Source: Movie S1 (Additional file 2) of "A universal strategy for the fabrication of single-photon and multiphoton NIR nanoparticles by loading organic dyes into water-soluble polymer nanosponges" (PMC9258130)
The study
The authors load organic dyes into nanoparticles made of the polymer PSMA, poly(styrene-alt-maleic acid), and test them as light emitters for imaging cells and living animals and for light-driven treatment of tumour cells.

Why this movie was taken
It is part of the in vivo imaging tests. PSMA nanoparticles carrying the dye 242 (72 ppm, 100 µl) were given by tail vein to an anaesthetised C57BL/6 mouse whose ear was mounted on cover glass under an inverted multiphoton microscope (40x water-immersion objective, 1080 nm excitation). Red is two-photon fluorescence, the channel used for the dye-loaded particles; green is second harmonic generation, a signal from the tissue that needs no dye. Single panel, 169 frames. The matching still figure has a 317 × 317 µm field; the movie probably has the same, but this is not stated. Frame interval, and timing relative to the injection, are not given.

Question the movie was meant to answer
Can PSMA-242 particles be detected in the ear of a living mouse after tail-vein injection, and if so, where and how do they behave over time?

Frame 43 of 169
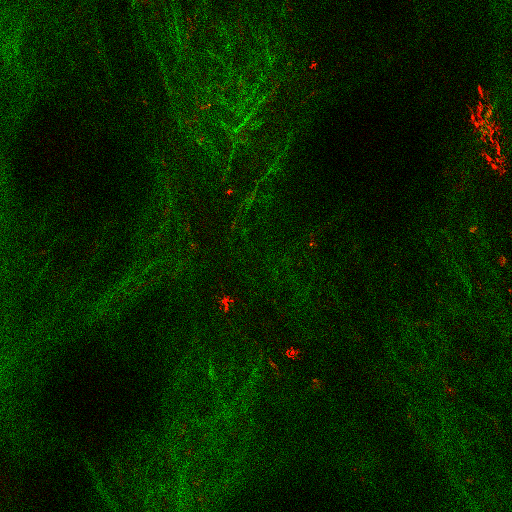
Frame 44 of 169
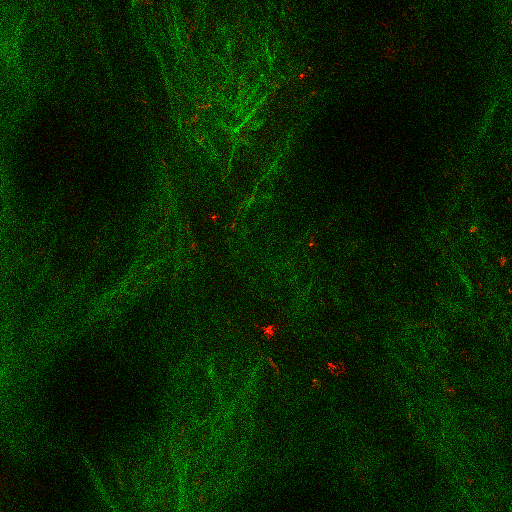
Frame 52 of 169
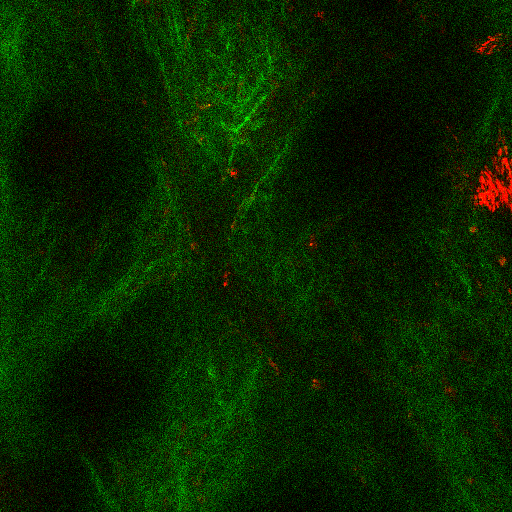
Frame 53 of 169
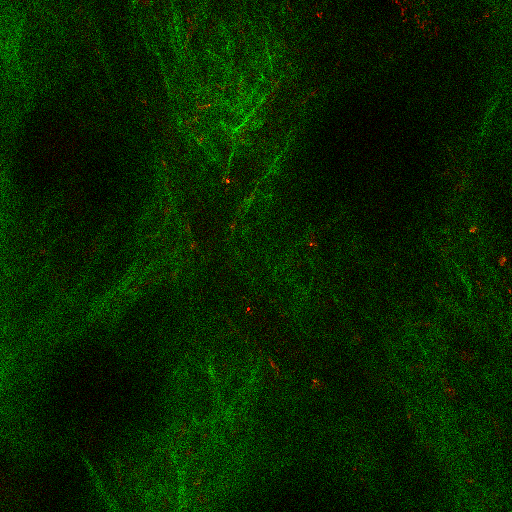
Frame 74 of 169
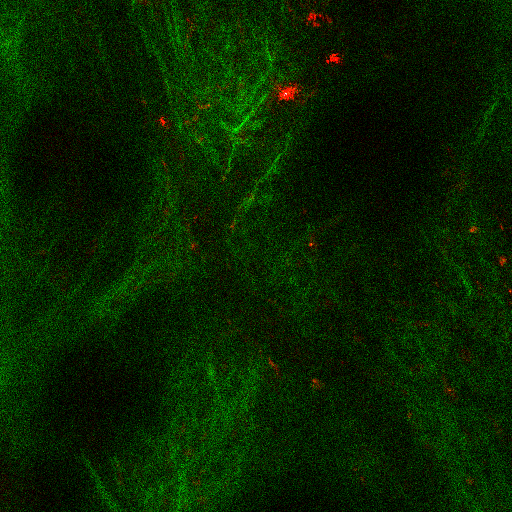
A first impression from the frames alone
The blood-borne signal travels in discrete cell-sized packets, with no visible plasma glow. Seen: the moving signal is compact bodies, many about 5–16 µm across if the field matches the still figure (317 µm). The lumens look dark again between passages. Known: well-dispersed nanoparticles are far below the optical resolution and would be expected to fill plasma evenly if concentrated enough to see. Inference: the detectable signal has been concentrated by blood cell uptake or binding, or by clumping in plasma. This matters because the biodistribution would then be that of a carrier or aggregate rather than of free nanosponges. The movie does not separate these, and dilute free particles could be below detection.

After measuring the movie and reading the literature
Injected nanoparticles show up as separate bright bodies
In two of two mouse-ear movies, dye-loaded particles about 80 nm wide appear in blood vessels as separate micrometre-sized bright bodies of very unequal size; in the one movie with a clear start most of the added light is in these bodies, but whether they are clumps or particles carried by blood cells was not tested.

What these bodies are was not tested: there is no cell or plasma label, no sizing in blood, no clock and no uninjected mouse. What can be tested is whether the blood-borne signal is discrete, and it is. A strict detector finds nothing in 35 of 35 early frames and 1-15 bodies in 134 of 134 later frames (821 detections). They travel along branches and trunk, registration is stable, and they are almost purely red. Between 76% and 93% of the red light added to the vessels lies in or next to them. Discrete bodies recur in the one other movie, PSMA-YI-1, smaller and without a clean onset (80 detections in frames 1-34).

Two parts of the first reading need correction. Size: half-maximum diameters have a median of 3.1 um with a tail to about 8 um, only 45% of network detections reach 5 um even by threshold, and light per body ranges about 60-fold. 'Cell-sized' fits part of the population. Glow: none is visible by eye, but three of four lumens gain light between bodies, by 14-35% of the total gain; the fourth does not. Spill-over may explain some of the wide-vessel rise. Trunk and left branch were already creeping up before any body arrived. A weak plasma signal remains possible.

Single 81-nm particles (Table S2) cannot look like this, so the dye has been concentrated (inference). Clumping is the favoured cause, about 55%. Bodies are present in the first arrivals, and the median size stays at 2.9-3.4 um throughout (42 detections in frames 35-45); the ear was observed during the injection. Shapes are ragged. Against this, the largest bodies come later: the 95th percentile of light roughly doubles in frames 61-110 before falling, which later clumping or cell loading could also produce. The authors found particles stable in buffer. Immediate sticking to blood cells or platelets is fully open. Light cannot be converted to dye mass, because the display is saturated, zero-clipped and uncalibrated.

The paper's Fig. 4f,g shows the same bodies with arrows, described only as particles reaching the ear. Fig. S31, a third formulation used for angiography, could not be opened; even filling there would limit the claim. The nearest paper opened, on quantum dots in lung microvessels, already shows dispersed particles clustering in vivo, and neutrophil uptake in blood is known for PLGA. This is an unremarked new case of a known problem. Decisive tests: sizing in fresh plasma and whole blood, cell and plasma labels in vivo, and time-stamped recording from before injection.

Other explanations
1. Rapid binding to the surface of blood cells or platelets, about 23%. For: needs no slow uptake; some bodies are cell-sized. Against: about 60-fold range in light, ragged shapes, 55% below 5 um. Not excluded: no cell label.
2. Phagocytosis by circulating leukocytes, about 10%. For: PSMA-242 enters cultured cells, though those were imaged after 16 h; the largest bodies appear later (frames 61-110). Against: bodies are present in the first arrivals and the median does not grow. Frame interval is unknown, so 'first arrivals' could cover minutes.
3. Dispersed particles hold most of the dye MASS but are dim. Compatible with explanation 1 as a statement about light. 3 of 4 lumens gain some light between bodies; grey levels are saturated, zero-clipped and uncalibrated, and clumped dye may emit differently. Cannot be excluded.
4. Native autofluorescent cells or debris, about 3%. Against: 0 of 35 early frames, then 134 of 134.
5. Imaging artefact, under 3%. Against: motion along vessels, stable registration, almost purely red change (R +88, G +3.6, B +0.7).
6. Dye leaked and precipitated: a form of explanation 1, not separable; the authors report leakage below 6.25% after two days.
The remainder is unassigned.

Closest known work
PMC11615809 (opened, passages read): nearest. Intravenous amine quantum dots, monodisperse before injection and not aggregating in blood ex vivo, formed bright clusters soon after injection in lung microvessels of living mice. Same: clusters in vivo from initially dispersed particles. Differs: quantum dots, lung, immobile clusters. Left as new: flowing bodies, a PSMA carrier, ear vessels and the share of light they hold; no new principle.
PMC9258130 (source, opened): same movies and the dots in Fig. 4f,g; does not discuss what they are.
PMC10674452 (opened, passages read): PLGA clusters along tumour vessels within 20-30 min (outside the vessels) and uptake by neutrophils in the bloodstream; supports the cell-carriage rival.
PMC12834011 (opened, passages read): review of intravital nanomedicine; the passages returned do not describe this case.
PMC12257593 (opened, passages read): plain PSMA precipitates above about 5-10 mM Mg2+/Ca2+. Only a lead: above plasma calcium (about 1-2.5 mM, established knowledge), and polymer rather than these particles.
PMC6321227, PMC5914133 (openings only): quantum dots and AIE dots reported as vascular imaging agents; not opened.

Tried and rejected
First detector fired on fixed bright tissue before onset (baseline maximum 57.8) and was replaced. First YI-1 count used frames 130-169 as baseline and gave zero there by construction; replaced by a temporal-median detector. Light-budget step in a check crashed; redone in a check. Frame interval could not be recovered from breathing or heartbeat: shifts under 0.4 px, no dominant period, so no speed is claimed. Automatic linking gave only 9 tracks of 5 frames or more; distinct bodies were therefore not counted. My earlier statement that bodies do not grow was narrowed to the median, because the upper tail rises in frames 61-110. Dye-dependent clump size was dropped from the novel case (one movie per dye, brightness differs). Fig. S31 could not be opened. One late search was refused by the limit.

